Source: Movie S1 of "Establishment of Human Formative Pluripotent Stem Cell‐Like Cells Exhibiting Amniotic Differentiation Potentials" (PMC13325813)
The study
The authors culture human pluripotent stem cells as single cells in 3D Matrigel, in E8 medium with the Wnt inhibitor IWP2. They call the resulting cells hfPSC-LCs and test which cell types they can form.

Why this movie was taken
It is part of the mesoderm test. hfPSC-LCs were put through a cardiac induction protocol: IWP2 removed, CHIR99021 (a Wnt activator) for one day, later XAV939 (a Wnt inhibitor) for one day, then RPMI with vitamin C and B27. Time-lapse images of the colonies were taken. The view is a single panel that looks like transmitted light; no fluorescent marker is stated for this movie, and the pink-to-green tint across the field is not explained. The methods say images were captured over a 3-min period, but the frame interval and whether playback is real time are not given. There is no printed clock or scale bar. The parent cell line, magnification and day of differentiation are not stated for this movie.

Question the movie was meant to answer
Does the colony move during the recording, and if so, which parts move and with what timing?

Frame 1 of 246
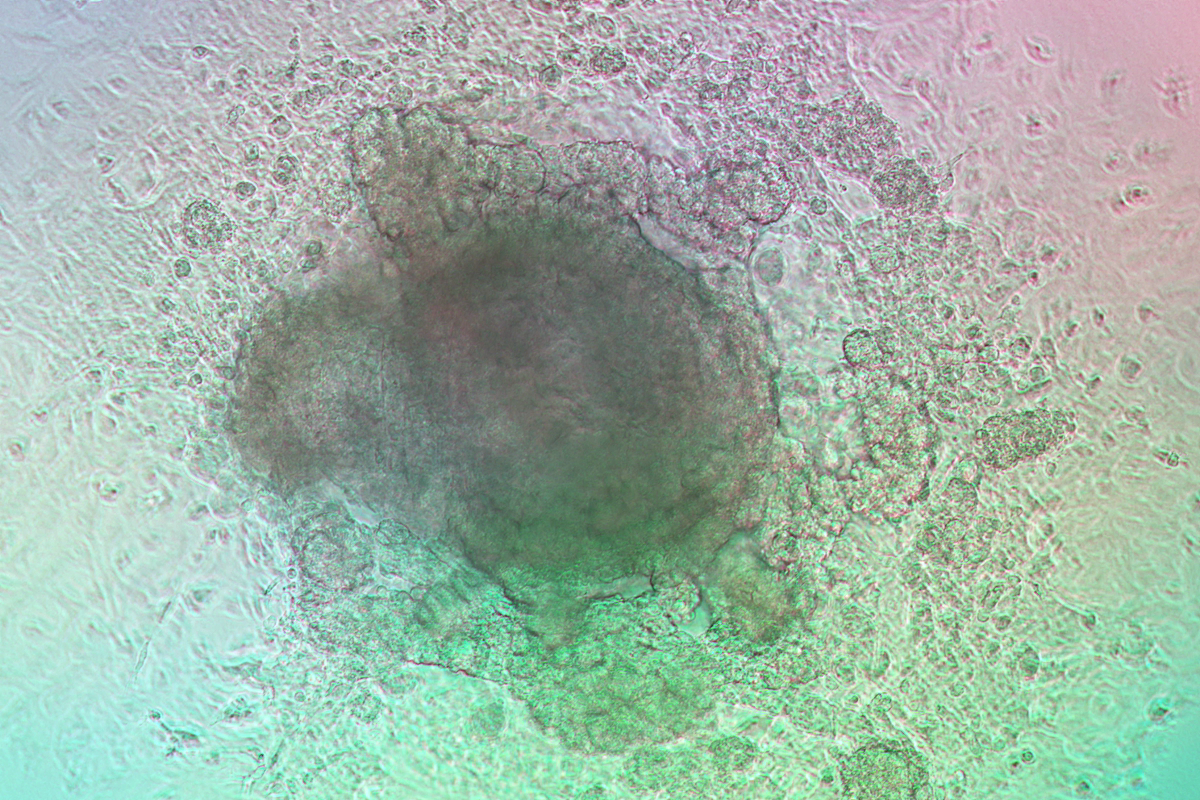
The colony began as human pluripotent stem cells and has been pushed toward heart muscle. In standard cardiac protocols, CHIR99021 stabilises β-catenin to drive cells into mesoderm, and later Wnt inhibition with XAV939 steers that mesoderm toward cardiac progenitors. If cardiomyocytes formed, some should depolarise spontaneously and pass the action potential through gap junctions. Calcium entering each cell would release more from the sarcoplasmic reticulum, so coupled sarcomeres shorten together and pull on the surrounding tissue, then relax as calcium is pumped back. The movie tests for that behaviour: rhythmic, self-driven shortening, and whether one region or the whole colony takes part.

At this moment the tissue has a multilayered core, so thick that little light passes, with a second lobe joined to one side. Thinner, lumpy cell sheets and rounded clusters fringe it, with clear gaps that may be fluid-filled spaces or tears. Beyond them, flat, elongated cells spread over the substrate, probably stromal or other non-muscle derivatives. The folded margins and the thin bridges of tissue beside the gaps should reveal any pull from the core. Without a marker, shape alone cannot identify cardiomyocytes, and a single frame cannot say whether the colony is resting, contracting or not beating at all.

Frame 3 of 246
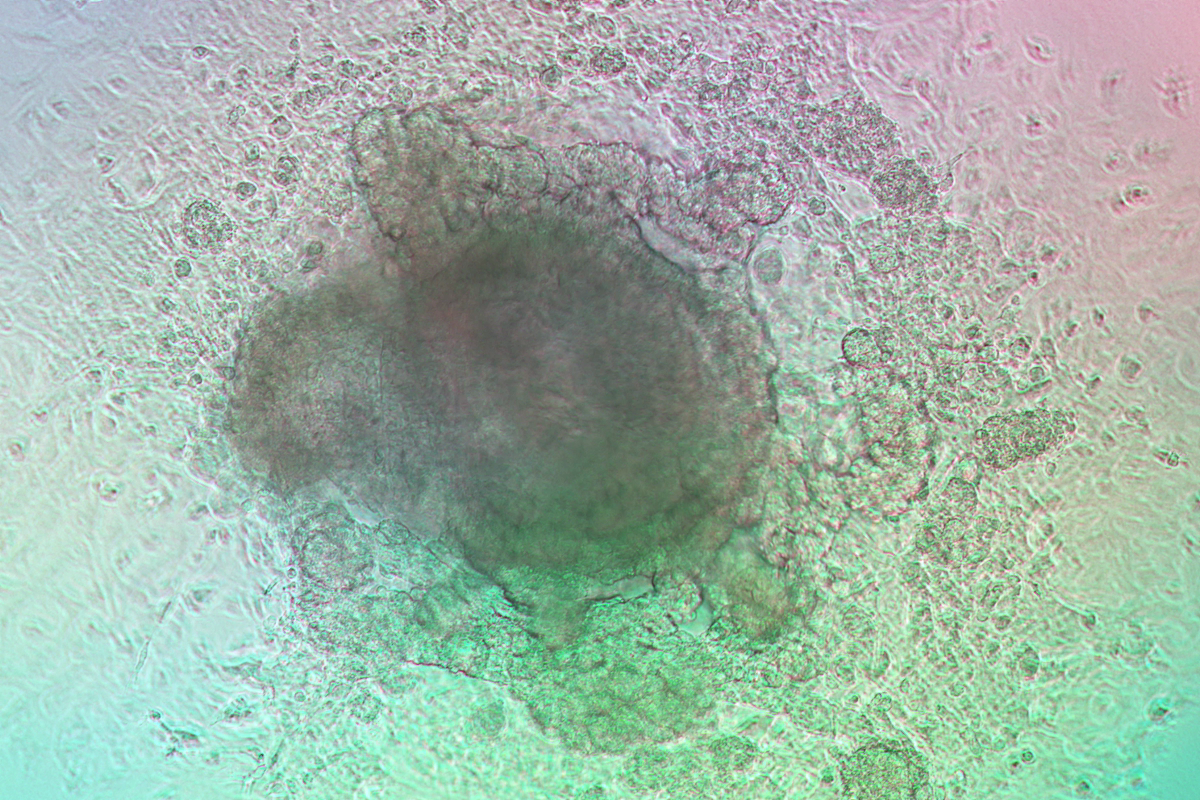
The core appears to begin a contraction: its interior shifts first, toward the side lobe, by about 1% of the core's width, while the flat cells farther out stay in place. That contrast argues against stage drift or a bump to the dish. The colony is unchanged at frame 2, and movement first appears at frame 3. The core's margin beside the clear spaces and the folded sheet above it draw inward by about half as much or less, and the clusters and lower lump have barely moved. The slit beneath the core keeps its width. The side lobe's outer edge moves out very slightly, but less than the tissue where it joins the core, so the lobe is being squeezed or is itself shortening.

A pull that starts inside the core and has hardly reached its attachments would fit electrically coupled cardiomyocytes beginning to shorten after a shared action potential, with the attached sheets probably dragged along. Much of the texture change in the thick core is smear from tissue moving during the exposure. One inward movement does not establish a beat; relaxation and repetition would, and slow, non-muscle actomyosin tension cannot be excluded without a known frame interval.

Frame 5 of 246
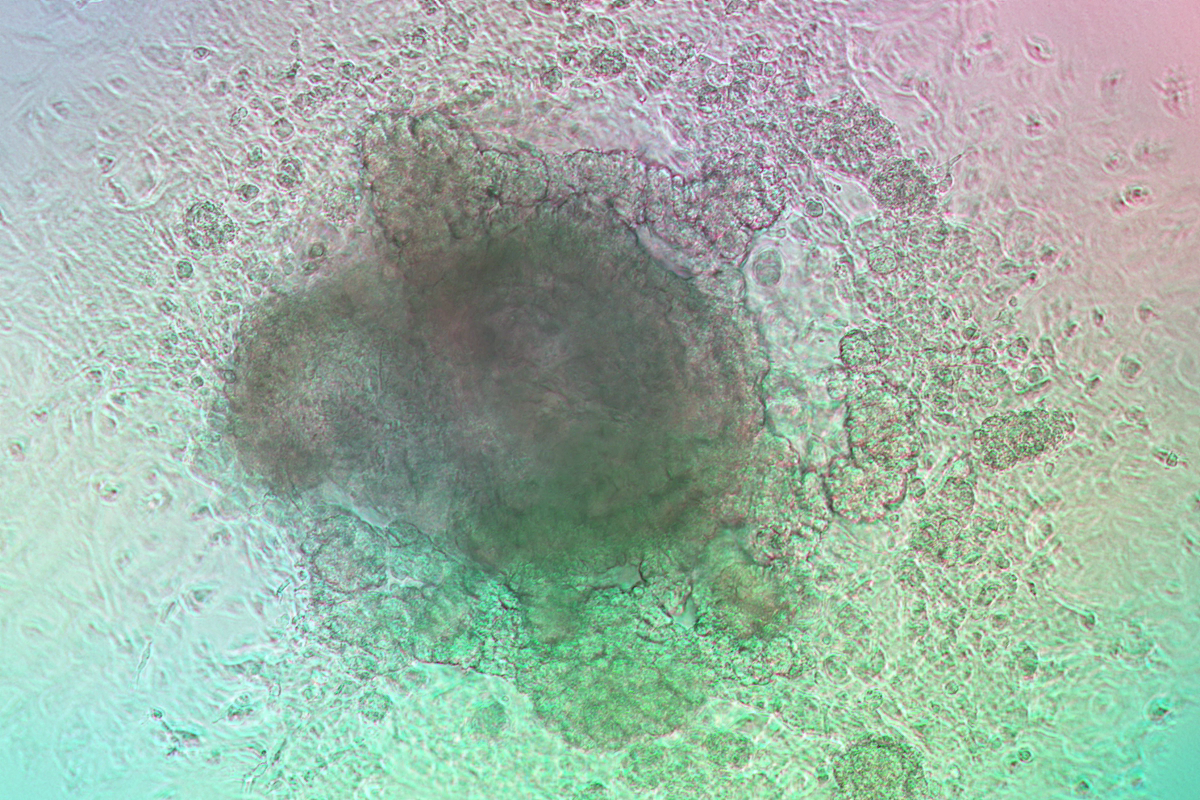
The core contracts strongly and reaches its peak, drawing the attached tissue in with it. Nearly all of this pull comes by frame 4, when the core's interior has moved about 4% of the core's width. By frame 5 the interior has already begun to ease back, while the margin, the neighbouring clusters and the lower lump reach their farthest inward positions. The folded sheet above moves toward the centre, the lump below moves up and inward, and the clusters beside the core travel as far as the core itself. These opposing movements converge on the core while distant flat cells stay put, supporting local traction.

The slit beneath the core shortens as one end is drawn inward and its lower lip is lifted, and the gap beside the lower lump narrows. The clusters take on bolder outlines as they move, so they are probably tethered and tilting into focus. The side lobe shortens by about 4% along its length: its junction with the core is driven toward it, while the lower part of its outer edge moves in toward the core. It is therefore compressed or contracting, not stretched. The slight lag of the outer parts fits soft tissue following a contracting centre. Coupled cardiomyocyte shortening remains plausible; full relaxation has yet to appear.

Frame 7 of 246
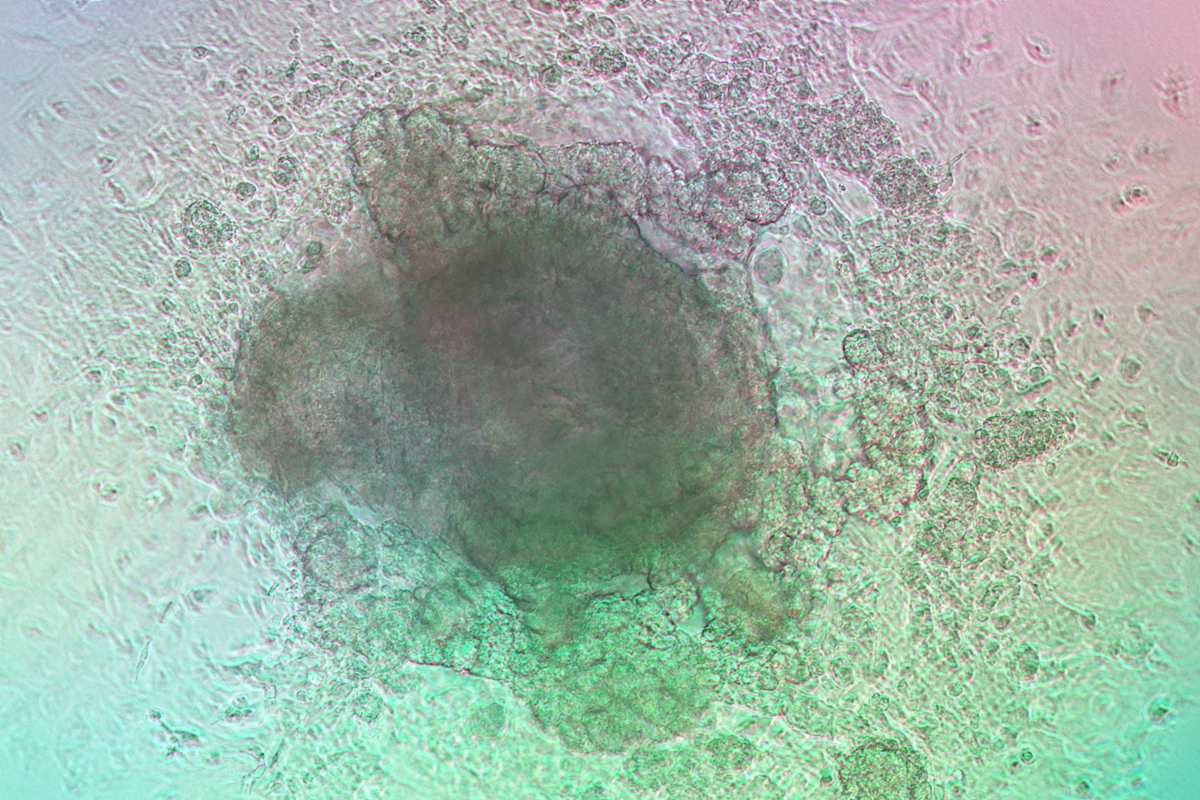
The core now relaxes, supplying the return phase that was missing. Recoil is spread over two frames: the core's interior has given back more than half of its shortening by frame 6 and nearly 90% by frame 7. The outer parts let go later. The lower lump is still at about 90% of its full displacement at frame 6 and more than a third at frame 7, with the clusters and lower sheets in between, so release runs from the centre outward. The folded sheet above springs back with the core. The side lobe lengthens again and the lower part of its outer edge moves back out. The clusters lose their bold outlines, consistent with tethered tissue tilting back. Flat cells farther out stay in place.

If these are cardiomyocytes, calcium is probably being pumped back into the sarcoplasmic reticulum by SERCA and expelled by the sodium–calcium exchanger, so cross-bridges detach and stretched matrix and titin restore length. In spontaneously beating human iPSC-derived cardiomyocyte sheets, relaxation also spread from the centre to the periphery (PMC7511828); here the late return could equally be viscoelastic drag on attached tissue. This reversal weakens the case for sustained actomyosin tension and favours a twitch, but a second contraction is still needed to show rhythm.

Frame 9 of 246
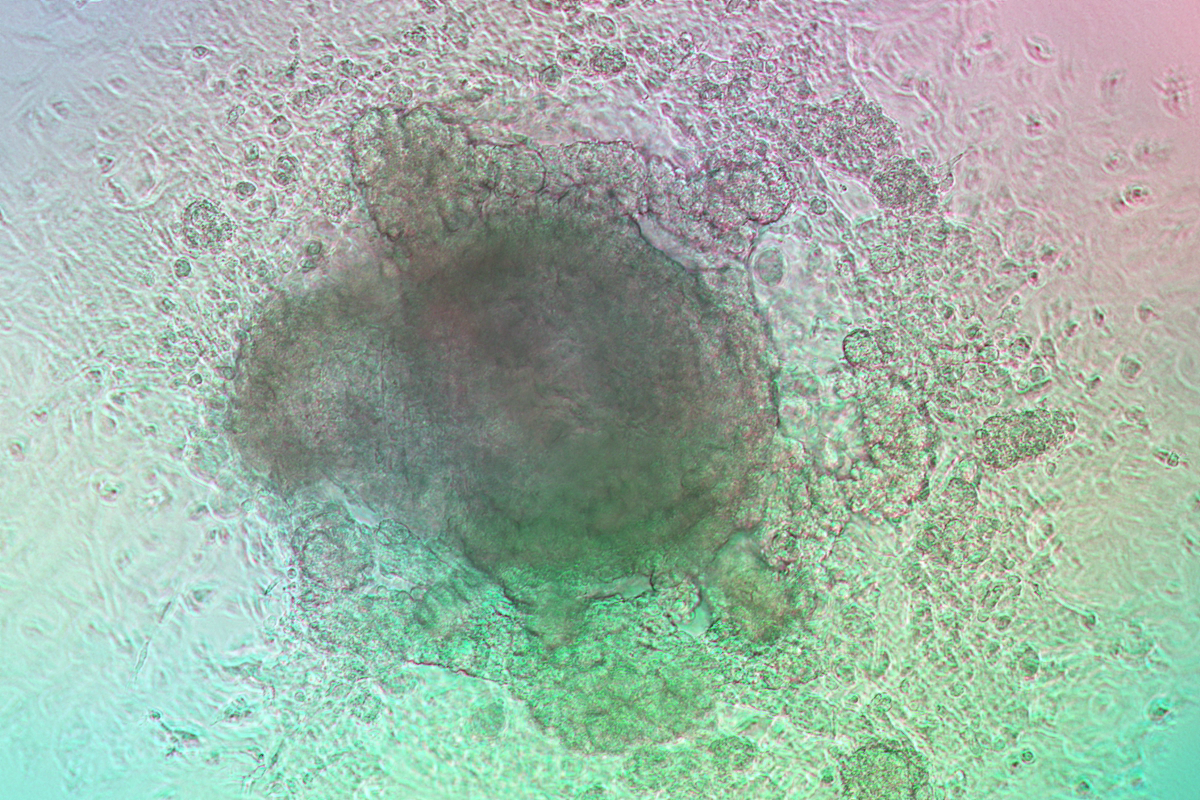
The core is finishing its relaxation, and the recoil is slowing. Its margin beside the clear space eases outward a little more by frame 8 and is at rest by frame 9, and the folded sheet above settles with only slight movement. The largest remaining movement is in the lower lump, the last piece to return: it goes from about a third of its full displacement back almost to rest by frame 8, reopening the gap beside the lower sheet. The flat outer cells stay still.

A quick return followed by a smaller, slower one is what a twitch would leave: most cross-bridges release as cytosolic calcium falls, then viscoelastic matrix and passive cells creep back toward rest length. That mechanism is inferred, since calcium is not imaged. No new contraction has started, so the colony is probably entering a resting interval. In spontaneously beating cardiomyocytes, slow depolarisation during such a pause would bring on the next beat; its arrival here is still the missing test of rhythm.

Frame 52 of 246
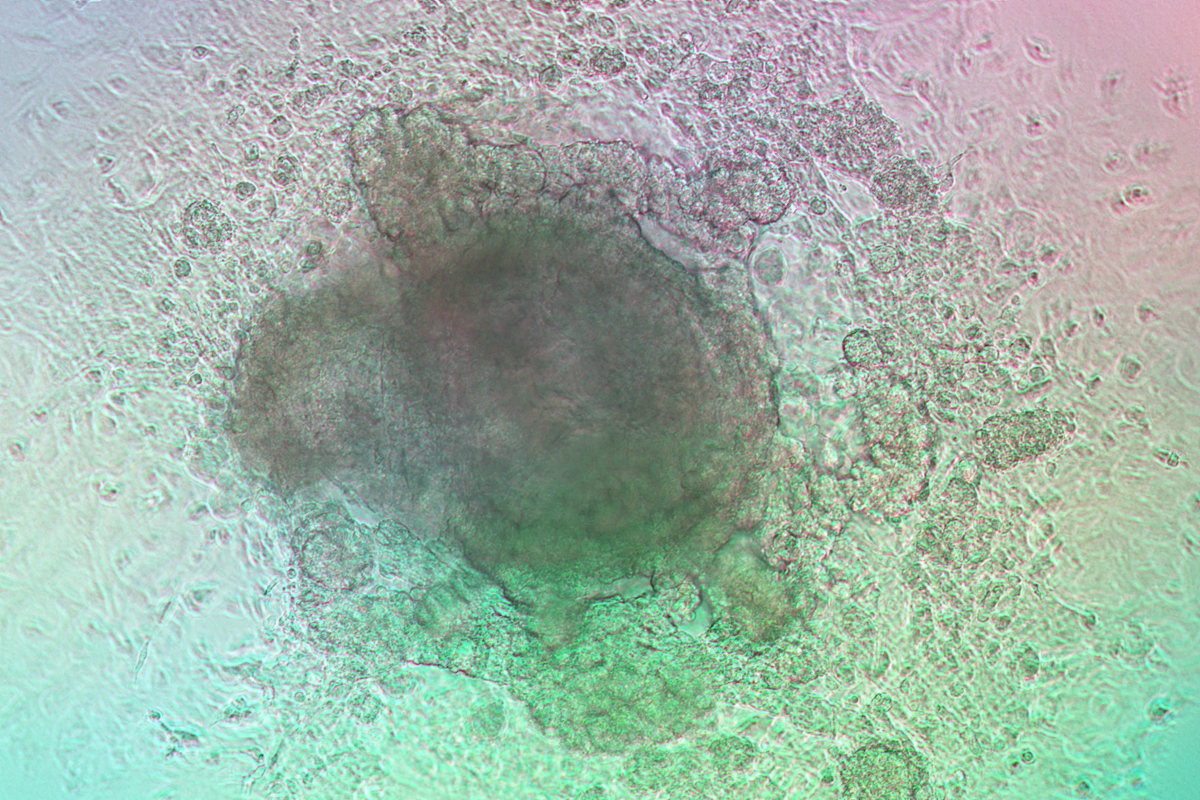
The core has contracted five more times, so the missing test of rhythm is met: the tissue shortens, relaxes and repeats. Pulls peak near frames 14, 22, 30, 38 and 46, eight to nine frames apart, and each is almost the same size as the first. In the latest, the margin pulls inward at frame 45, peaks near frame 46 and gives back most of its shortening by frame 48, followed by a small creep outward and a pause through about frame 51. A very slight shift of the core at frame 52 may be the next onset. In every beat the upper sheet and lower lump draw toward the core while distant flat cells stay put, and the lower lump is the last to return.

A repeatable pull from the same region strongly favours coupled, spontaneously active cardiomyocytes over sustained non-muscle tension. Each beat probably follows a pacemaker depolarisation that spreads through gap junctions, although neither voltage nor calcium is imaged. Movement fills about five frames of each cycle and rest the remainder, but without a frame interval that gives no beat rate.

At rest the margin, slit and attached clusters closely match frame 9, so earlier contractions left no obvious tearing or lasting shortening. Elastic matrix and passive neighbours probably restore the tissue's length after each beat.

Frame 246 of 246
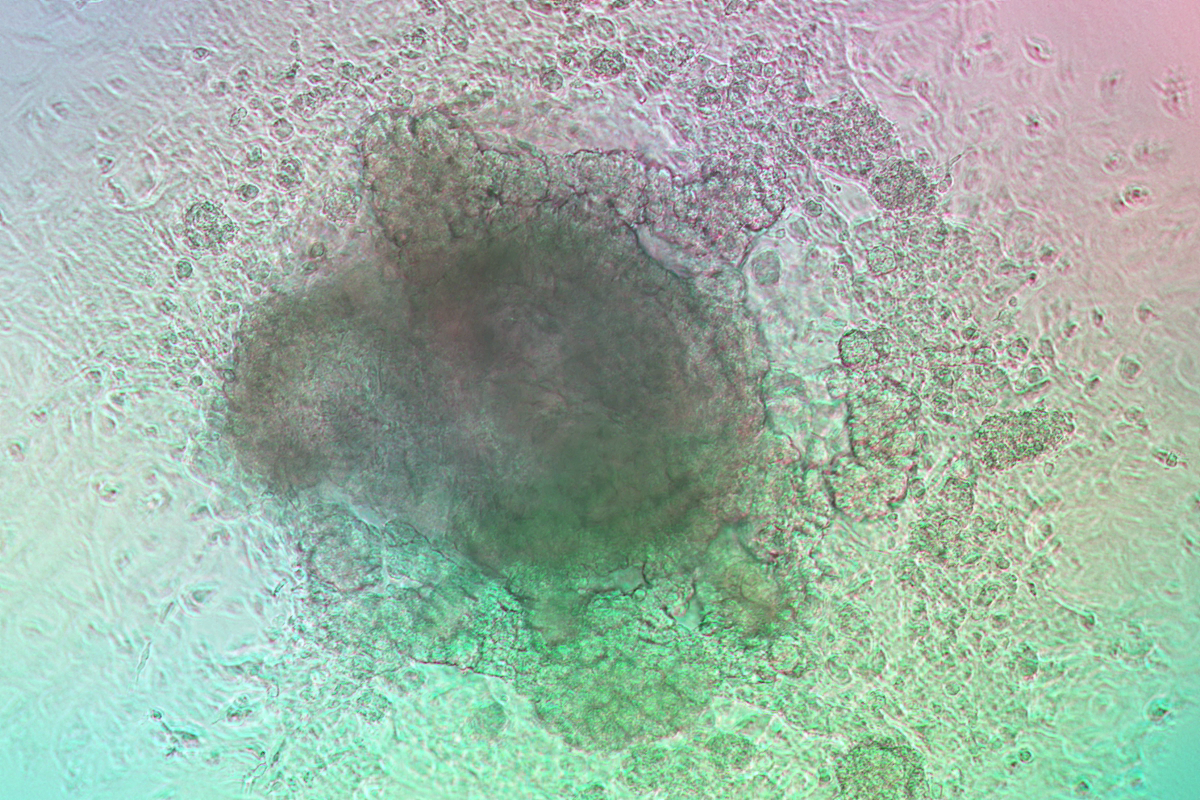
The core is contracting again as the recording ends, after 23 more complete beats since the last note. They come every eight to nine frames with no missed beat, and the core's excursion stays near 4% of its width from first to last, so neither rate nor strength visibly declines. The tissue is at rest in frame 244, the core's interior begins to shift at frame 245, and most of the visible pull comes in frame 246. The core's margin draws in from the clear space, the upper sheet moves down toward the core, and the lower lump and neighbouring clusters are dragged inward, while distant flat cells stay put. A fast onset after a quiet pause fits a pacemaker depolarisation spreading through coupled cardiomyocytes, followed by calcium-triggered sarcomere shortening, though neither is imaged.

The side lobe shortens along its length again, as in the first contraction, with its junction with the core driven toward an outer edge that hardly moves outward. It is therefore compressed by the core or contracting with it; movement alone cannot say which.

At frame 244 the resting tissue closely matches frame 52, so it returned to the same length without obvious tearing or remodelling. The core's interior has reached its usual full excursion by frame 246, but the lower lump has not, and the relaxation is not recorded. Movement supports functional cardiomyocytes, but sarcomere markers or calcium recordings would be needed to confirm them.

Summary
The core works as a contractile unit that shortens, pulls on attached tissue and returns to the same resting shape. In the first beat, inward movement begins at frame 3, peaks at frames 4 to 5, is more than half reversed in the core's interior by frame 6 and is almost gone by frames 7 to 8. Similar cycles repeat through the whole recording: 29 complete cycles and one cut-off onset at frames 245 to 246, spaced 8 to 9 frames apart, each moving the core by about 4% of its width with almost no change in size.

This pattern fits coupled, spontaneously active cardiomyocytes. From other work, a pacemaker depolarisation would spread through gap junctions, calcium would trigger sarcomere shortening, and calcium removal would allow relaxation. Elastic matrix and passive cells probably restore length. The upper sheet, lower lump and nearby clusters are pulled along, while distant flat cells stay put. No tearing or lasting shortening is apparent.

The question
The movie clearly answers that the colony moves and where, but only partly answers the timing. The thick core and its attached sheets and clusters pull inward (frames 3 to 5) and release (frames 5 to 8), and the cycle then repeats steadily to frame 246. The cycle averages 8.3 frames, with about five frames of movement followed by a pause. If all 246 frames spanned 3 minutes, that would be about 10 beats per minute, but each contraction and relaxation would then last over 3 seconds. In single human iPSC-derived cardiomyocytes beating at 12 to 66 per minute, contraction plus relaxation took about 0.4 to 1 second (PMC3984432). Either this thick tissue moves unusually slowly or, more probably, the frames are closer together and the rate is higher. The interval is unconfirmed, and sparse sampling could also disguise a faster rhythm. The companion calcium recording of a separate preparation shows signals repeating about every 1.4 to 1.6 seconds on its own clock, so excitable cells do form, but it does not set this colony's rate. Movement alone does not prove cardiomyocyte identity.

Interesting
First, the side lobe is shortened, by about 4% of its length, each time the core contracts (frames 4 and 246). Its junction with the core is driven outward while its outer edge barely follows or, lower down, moves inward. It may be passive tissue squeezed by the core or muscle contracting with it. Confidence in the shortening is good; in the cause, low. Calcium imaging with later cardiac troponin T staining would separate these possibilities.

Second, the rhythm is nearly constant, with intervals varying by about one frame, close to what sampling alone would produce. One dominant pacemaker region may drive the core. Regularity is well supported within the frame sampling; a single pacemaker is a guess. Fast voltage imaging, ivabradine to block HCN channels, and a gap-junction blocker would test it.

Third, release runs from the centre outward: the core's interior begins to ease by frame 5, while the lower lump lets go about one frame later, in beat after beat. In spontaneously beating cardiomyocyte sheets, relaxation also spreads from centre to periphery (PMC7511828). Here, attached tissue may follow with a viscoelastic delay, or a separate region may contract longer. Confidence in the delay is good, in its cause low. Fast displacement mapping with calcium imaging, before and after cutting the tissue bridge, would distinguish these.

